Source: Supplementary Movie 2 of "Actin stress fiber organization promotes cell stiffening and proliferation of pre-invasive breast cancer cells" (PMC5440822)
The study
The authors use MCF10A-ER-Src cells, a human breast epithelial line carrying v-Src fused to the ligand-binding domain of the oestrogen receptor, so that Src can be switched on with tamoxifen (TAM, 4OH-TAM). They ask how cells change over time after Src is activated, looking at shape, growth, movement, the actin cytoskeleton and mechanics.

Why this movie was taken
It is part of the basic description of the cell model in flat (2D) culture. Cells were treated with TAM and filmed for 48 hours; a companion movie shows the same line given only the vehicle, ethanol. It is a single panel of transmitted-light DIC, greyscale, with no fluorescent marker. The methods give a 10x objective, 37 °C, 5% CO2 and one image every 15 min for 2D cultures. The printed clock (hours:minutes) runs from 00:15 to 48:00. There is no scale bar. The exact medium used for this movie is not stated.

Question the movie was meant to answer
Do the shape, arrangement, attachment, number or movement of the cells change during 48 hours of TAM treatment, and if so, when and how?

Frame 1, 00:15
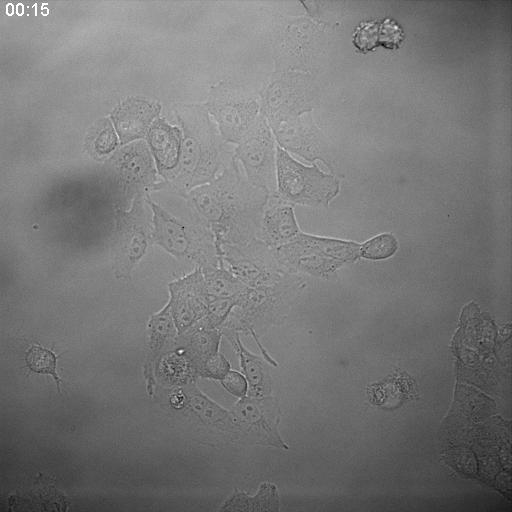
These are MCF10A breast epithelial cells, which normally spread on a substrate through integrin adhesions, hold neighbours through E-cadherin junctions tied to actin, and crowd into a cohesive sheet as they divide. They also carry v-Src fused to the oestrogen receptor's ligand-binding domain, which is generally thought to be held inactive by Hsp90 until tamoxifen binds. Once released, Src can phosphorylate focal adhesion and junction proteins and actin regulators, so the experiment asks whether attachment, cohesion, shape, movement and cell number change.

At 15 minutes on the clock the culture is sparse and mostly epithelial, and serves as a near-baseline. Most cells sit in one loose island, with parts of others at the field margins. They are so flat and thin that they give little DIC contrast, and nuclei with distinct nucleoli show through. Neighbours meet along sharp, straight borders, probably junctions, but gaps remain inside the island and its edge cells extend broad lamellae or tapered tails, so the sheet is not closed.

The population is already mixed: a few cells are compact or rounded, including a granular pair lying apart, which could be dividing, poorly attached or dying. This early, such variety probably predates any Src effect.

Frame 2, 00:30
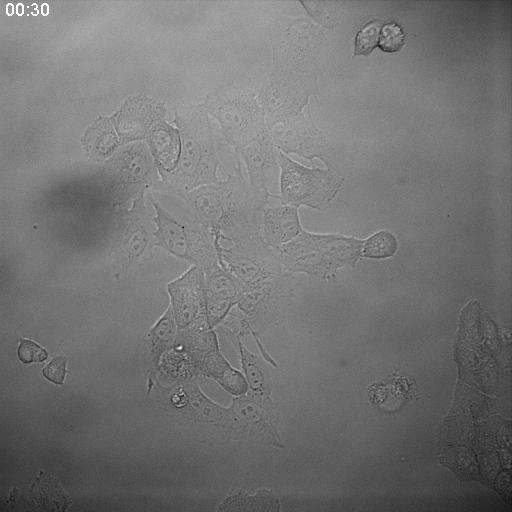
The culture is dividing and remodelling its edges while the main island stays cohesive. The isolated cell with fine spikes has been replaced by two smooth, compact cells side by side, most likely daughters. The spikes were then probably retraction fibres of a mitotic cell, though cytokinesis itself fell between frames and a second cell migrating in is not excluded. In the upper granular pair, one partner has become smooth and angular, so it is attaching and spreading. That weakens death as an explanation for this pair, and blebbing daughters leaving mitosis would fit. The lower granular pair barely changes.

In the island, the small rounded cell near the lower gap now lies broadly against its neighbour, and a free margin puts out short, ragged protrusions, probably actin-driven. Nuclei hardly move and most contacts persist. These are ordinary behaviours of growing epithelial cells, so none can yet be credited to Src.

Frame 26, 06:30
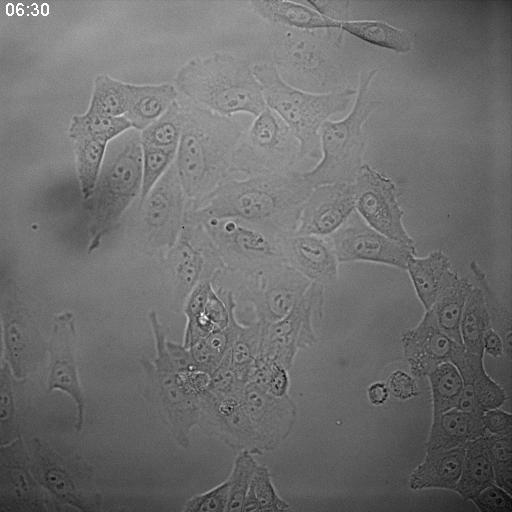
The cells are changing from a loose epithelial patch into a rearranging population, while still dividing and re-forming contacts. In the upper left, one cell splits into two spheres at 02:00 and a neighbour does so at 04:30; the later pair spreads again within about an hour, which fits mitosis, while one earlier daughter stays rounded longer. The lower-left daughters flatten, separate and elongate, with one trailing a thin tail. The upper granular pair has become two spindles joined at their tips, confirming they were viable. Such polarity needs protrusion at one end and adhesion release at the other, which Src could promote, but spreading after division does this too.

Edge cells from the island's right arm now touch the advancing neighbouring colony, and the lower gap has closed, so cohesion is being remodelled rather than lost. A rounded cell in the lower cluster blebs violently at 02:00 and leaves granular fragments; refractile bodies later lie over neighbours, possibly engulfed remains. The other granular pair stays round for six hours, making mitosis unlikely. Cells in the ethanol movie also elongate, rearrange and divide in these first hours, so none of this points to Src yet.

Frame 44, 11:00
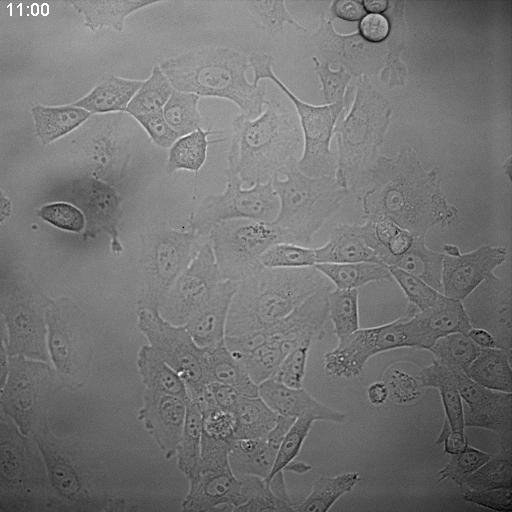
The culture is now dividing repeatedly and exchanging neighbours, without scattering. Several cells draw in their spread bodies and round up: paired spheres appear in the island's right arm near 08:00 and 10:00, and others at the margins from 09:30. Most spread again within 45-90 minutes, consistent with mitosis. The two top spindles become large spheres by 10:00; one shows a bar-like band, probably its chromosome plate, at 10:15 and is two cells by 10:30, so it was dividing. If these are the granular pair seen at the start, they divided again after only about ten hours, which weakens my idea that they were recent daughters then.

The right arm narrows into compact, tapered cells that, with a vesicle-rich cell advancing from the neighbouring colony, bridge open substrate and enclose a gap. Upper-left cells stretch into a chain, and a flat cell beside it contracts within half an hour, leaving fine retraction fibres; such quick rounding could precede division. Src probably could speed adhesion turnover and contractility, but low density and division offer alternatives.

Broad, flat cells persist beside these, so the response is uneven. In the long-rounded granular pair, the larger now has a thin skirt, from late spreading or swelling.

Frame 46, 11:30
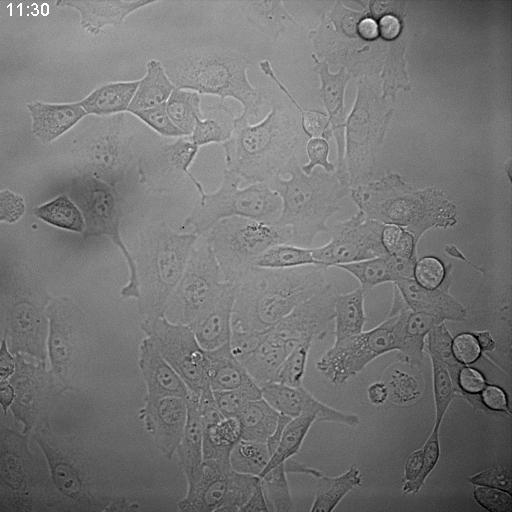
Several cells pass through mitosis almost together, and their shrinking footprints open the sheet, most clearly in the right-hand cluster. There, a spread cell becomes a sphere by 11:15 and paired spheres by 11:30, while two more round up nearby. Mitotic rounding normally combines loosened focal adhesions, cortical actomyosin tension and swelling, so these gaps need not mean lost cohesion. The top group resolves too: the daughters of the first division flatten as the second sphere divides by 11:30, so both former spindles were mitotic.

Two other cells divide without fully rounding. The long-tailed cell at the island's top narrows, then splits at a tight waist with its tail and forked foot still attached; probably some adhesions persisted through division. The upper-left cell with retraction fibres becomes two by 11:15, with some fibres still anchoring it, so those fibres reflected mitotic retraction.

The left-hand cell extends a broad-tipped process by roughly two nuclear lengths while its body stays put, indicating active protrusion. The granular pair hardly changes. Src's contribution remains undetermined.

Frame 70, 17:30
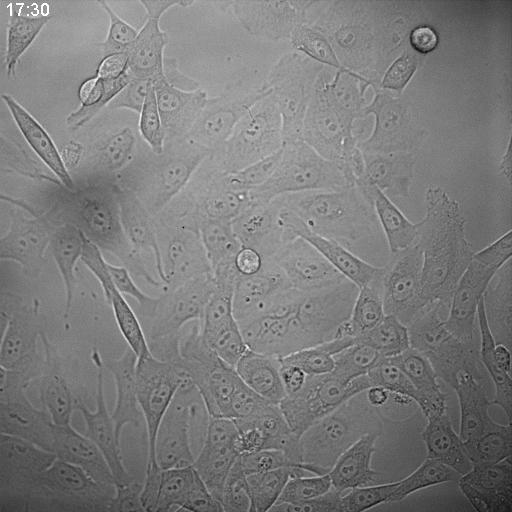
The culture is filling its open substrate by division, spreading and migration, while elongated cells become more prominent. The right-hand mitotic spheres have mostly flattened by 13:30, and their progeny and neighbours rebuild a continuous sheet, so the gaps came from mitotic rounding, not lasting loss of cohesion. Below it, a tailed cell withdraws its process and spreads into a broad, thin cell by 14:30.

On the left and upper left, cells stretch into slender spindles with long tails, some still touching at their tips. This suggests stronger front-rear polarity and adhesion turnover, which active Src could promote, though open space also favours it. Flat cells persist, so the response stays uneven.

A narrow, dark-granular cell rounds and shrinks among its neighbours from 15:30; early death or a passing loss of spreading would both fit. The larger granular cell's skirt barely moves for six hours, favouring swelling over active spreading; by 17:30 neighbours advance across it and its granules occupy a thin strip.

Rounding that does not lead promptly to division now appears. One upper-right cell is a sphere from about 15:45, and a central cell that was spread at 15:30 rounds by 16:00; both are still single and round at 17:30, longer than the mitoses seen so far.

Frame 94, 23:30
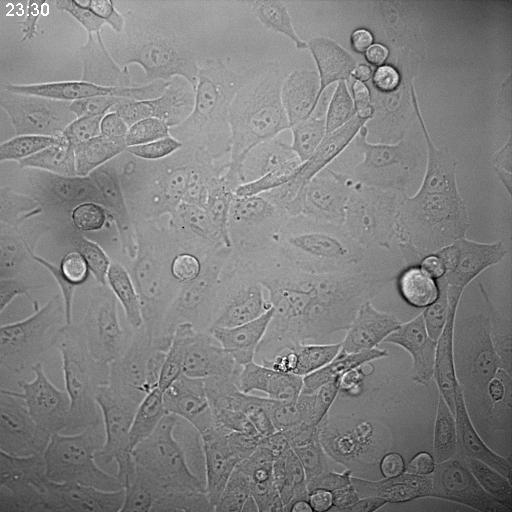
The population is separating more clearly into very thin, flat cells that hardly move and narrower, thicker cells that rearrange rapidly among and apparently over them. In the upper left, the spindles converge, and by 21:30 form a compact group with sharp shared borders and tapered outer cells, so elongation has not abolished contact. In the upper centre, a long cell lies across flat neighbours by 23:30. Such overlap would fit Src weakening contact inhibition of movement, which this cell line is reported to lose after Src activation (PMC5989152), though crowding may contribute.

Some cells now stay round for hours without dividing, then spread and round again. The central sphere is still single at 20:00; near it two cells part, flatten to lenses by 21:15 and are spheres again by 21:45. A left-hand spindle rounds at 18:30, stays a sphere for three hours, stretches into a spindle at 22:00 and rounds again within 15 minutes. The upper-right sphere never spreads. Such repeated, reversible rounding suggests weak or unstable attachment rather than mitosis.

Division continues normally elsewhere: four spheres in the lower cluster at 20:30 have largely respread by 21:30. A strikingly large cell rounds at the right, about 1.3 times the diameter of a nearby mitotic cell, perhaps polyploid. The dark granules of the shrunken cell sit in a spread, protruding cell by 20:30, so it survived or a neighbour engulfed it.

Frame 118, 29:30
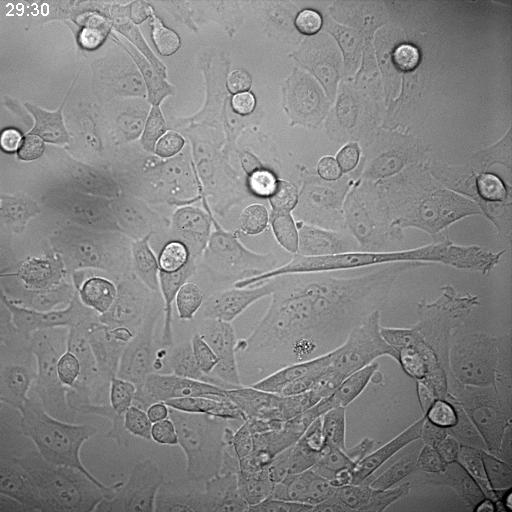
The thicker, motile cells are now spending more time rounded or compact, while very flat cells beneath and beside them barely move. Rounded cells that do not respread on the earlier 45-90 minute schedule are becoming common. In the upper centre an hourglass-shaped cell, probably dividing, becomes two spheres that are still round two hours later, so in these cells rounding outlasts division. The long-lived upper-right sphere persists, joined from 26:15 by another. This would fit weaker or slower-forming integrin adhesions under Src, but sitting on neighbours could also delay spreading.

Recovery still occurs: the very large rounded cell splits by 23:45 and lies in a group of four rounded bodies at 24:15, at least one of them probably a neighbour's daughter; most of the group flattens by about 25:30. That confirms division, possibly into more than two, which would suit a polyploid mother without proving it.

The compact upper-left group loosens into chains, pairs and single cells, so its contacts were temporary. A right-hand spindle stretches across a huge flat cell by 29:30, with one frayed, broad end and one tapered end. That extends the evidence for polarised movement over neighbours, although crowding remains an alternative.

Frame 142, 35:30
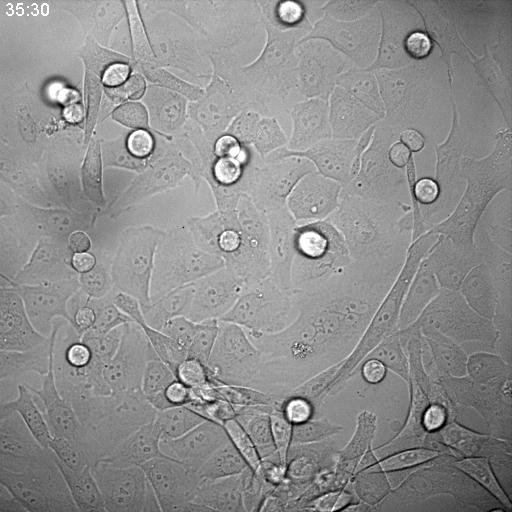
The culture is sorting into two layers: a flat, increasingly continuous sheet, and rounded or spindle cells resting on it. In the upper centre, a flat cell draws in by 30:30, becomes two by 31:30, and its daughters have flattened back among their neighbours by 33:30. The substrate therefore still supports respreading, and any adhesion defect is not uniform.

By contrast, spheres nearby gather from 31:30 into small clusters, blurred because they probably sit above the sheet's focal plane, and stay round for hours. Cell-cell adhesion seems to outlast substrate attachment in these cells, which Src acting on focal adhesions could explain; crowding onto neighbours could too. The upper-right sphere persists, so ordinary mitosis is now very unlikely.

Motile cells keep reshaping. The spindle over the huge flat cell has gone from that position by 30:30, and by 35:30 long cells cross its right side in another direction. Lower down, thick cells align into cords, then clump. Granular fragments beside the upper-left cluster from 32:30 suggest some death.

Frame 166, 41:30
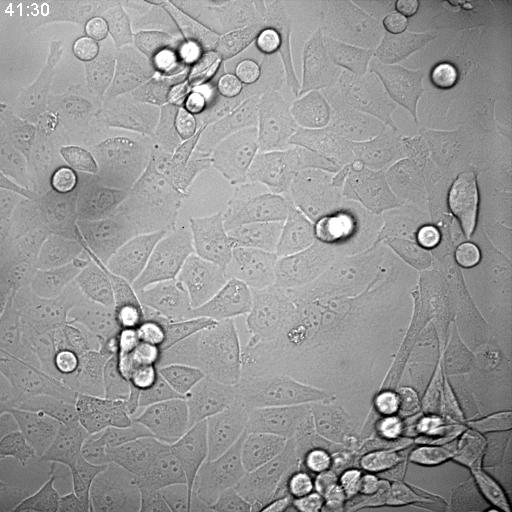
The loosely attached cells are now gathering into compact, raised clusters, while the flat cells beneath keep closing into a cobblestone sheet. In the upper left, a rounded cell divides by 35:45-36:15, but its daughters stay round and link end to end with a raised doublet by 36:45. The chain of four then swings and folds, joining other spheres and spindles in one clump by 39:30. Mitosis therefore feeds the raised population when daughters fail to respread. In zebrafish epithelium, v-Src cells likewise leave the sheet as they enter mitosis (PMC6224566), though by a different geometry.

Below, a cord of thick cells loses its link to neighbours further down and contracts into a tight ball between 38:30 and 39:30; spindles still extend from it, so some traction on the layer below probably persists. Such pulling-in needs cell-cell adhesion and actomyosin tension to exceed hold on the substrate, a balance Src could shift. The ethanol culture is also a closed sheet by now, yet its rounded cells are few and make no such clumps, so crowding alone is a weak explanation.

Rounding is not always mitotic: a left-hand spindle shortens to an oval, becomes a sphere by 37:30 and remains undivided four hours later. Attachment is still reversible, since a central sphere appears to flatten into the sheet by 39:30. Fragments near the upper-left group condense into a clump on or inside a flat cell, possibly engulfed.

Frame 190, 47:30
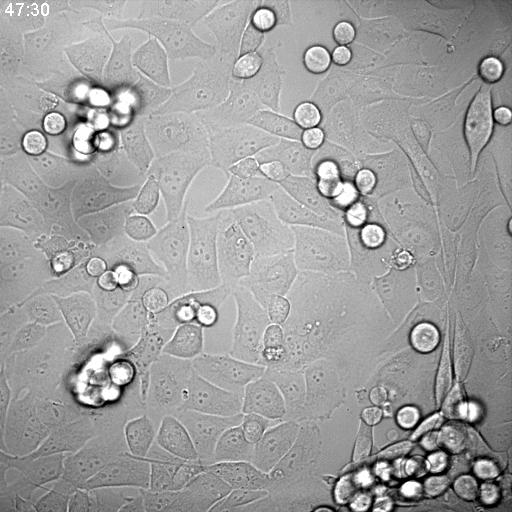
The loosely attached cells now pull together into raised, multicellular aggregates above a largely stable flat sheet. The upper-left group is still an elongated band of spheres and spindles at 44:30, then contracts into a ball within an hour; the lower-left group loses its long spindle and rounds up by 44:30. Both shift position as units, so cell-cell adhesion and probably actomyosin tension outweigh their grip below. A central doublet gains neighbouring spheres by 47:30, while lower-right cells pack densely beneath stretched spindles, which may bear tension.

Rounding is fast but recovery is slow: a lens-shaped cell at the left becomes a sphere by 42:30, and it and its partner stay round. The upper-right sphere drifts intact, favouring poor attachment over death. Blebbed or fragmented cells appear from 46:30, suggesting some death.

After nearly 48 hours, attachment and arrangement have changed strongly but unevenly. This fits Src weakening substrate adhesion. Crowding alone does not explain it: at 47:30 the ethanol culture is a denser flat sheet with only a few rounded cells and no raised aggregates, against roughly thirty rounded cells here.

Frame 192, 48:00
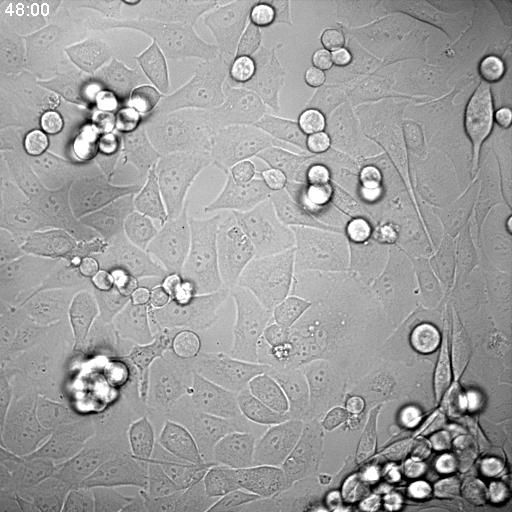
Cells that are still attached keep dividing beside the raised clusters, so proliferation continues in this culture. In the upper centre, a tapered, spread cell rounds between 47:00 and 47:30, shows a plate-like band, and is two touching spheres by 47:45. At the left, an angular cell likewise rounds by 47:30 and is a pair by 47:45, and a neighbouring doublet swings in to extend them into a chain. Both mothers had been spread about half an hour earlier, so this is ordinary mitotic rounding; it does not show that long-rounded cells still cycle. A third angular cell just below rounds completely within 30 minutes, though whether for mitosis or detachment is unknown.

Contacts among raised cells remain reversible: the central string breaks into pairs and singles, while the lower-left aggregate compacts further. The ragged cell at the left spreads into a spindle with a frayed end, so its blebbing does not establish death as I implied.

Over 48 hours the sparse patch became a flat sheet carrying rounded, motile and clustered cells, unevenly. The ethanol culture makes the flat sheet but not the raised cells, so the raised layer goes with TAM; Src-driven adhesion and actomyosin remodelling would explain it but is not reported by the images.

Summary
MCF10A cells hold the substrate through integrins and their neighbours through cadherin junctions, and both pull on actomyosin. Tamoxifen should release ER-Src to phosphorylate proteins at these sites. At 00:15 a sparse, flat, mostly cohesive patch occupied the field. Until about 11:30 the cells mainly divided, usually respreading within 45-90 minutes, and exchanged neighbours, much as in ethanol. From 11:00 to 23:30 spindle cells became prominent, and by 23:30 some lay across flat, slow-moving neighbours. From about 16:00 single cells began to stay round for hours without dividing; this became common after 24:00, and some daughters of divisions also stayed round. By 35:30 the culture formed two layers: a nearly continuous flat sheet with spheres and spindles on top. Between 38:30 and 47:30 raised cells contracted into compact aggregates, so their mutual adhesion and probably actomyosin tension outweighed their grip below. The ethanol culture grew into a denser flat sheet without this raised layer. Src probably shifted the adhesion balance, though the images do not report adhesion or tension.

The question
The movie, read with its ethanol partner, answers most of this. Shape, arrangement and attachment change: flat cells at 00:15, overlapping spindles at 23:30, many spheres above a sheet at 35:30, and multicellular clusters at 48:00. The response is uneven, since many cells remain flat. Late on, roughly 25-30 rounded cells are present at a time, against a few in ethanol, and some stay round for 13 hours or more, whereas the longest followed in ethanol lasted about three hours. Since the ethanol sheet is at least as crowded, crowding alone does not produce the raised cells. Early elongation, division and an occasional giant rounded cell occur in ethanol too. Cell number rises, with divisions from early on to 47:45, but immigration contributes and growth rate was not measured. Movement looks more polarised in spindle cells and later includes clusters shifting as units, but speeds were not tracked. Onset is gradual, from about 16:00 and most evident after 24:00. One field per condition limits the comparison.

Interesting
First, flat and raised cells coexist under one treatment. They could differ in ER-Src level or in when they last divided. The split is clear, its cause unknown; a Src activity reporter followed through each cell's fate would test it.

Second, rounding separates from division in both directions. The upper-right sphere stayed round and single from about 15:45 to 48:00, over 32 hours, and other cells rounded, spread and rounded again without dividing. Conversely, some cells divided and their daughters never flattened, one pair joining a raised chain by 36:45. Mitosis may thus be a moment when weakly adhering cells leave the sheet; in zebrafish epithelium v-Src cells are extruded at mitotic entry (PMC6224566). The late divisions at 47:45 began from spread cells, so whether long-rounded cells still cycle is open. A cell-cycle reporter with paxillin and a death dye would tell.

Third, loose chains and bands contracted into balls within about an hour (38:30-39:30, 44:30-45:30). Actomyosin pulling through cadherins is plausible but unproven. Blocking myosin II or E-cadherin before compaction, with traction measurements, would test it.

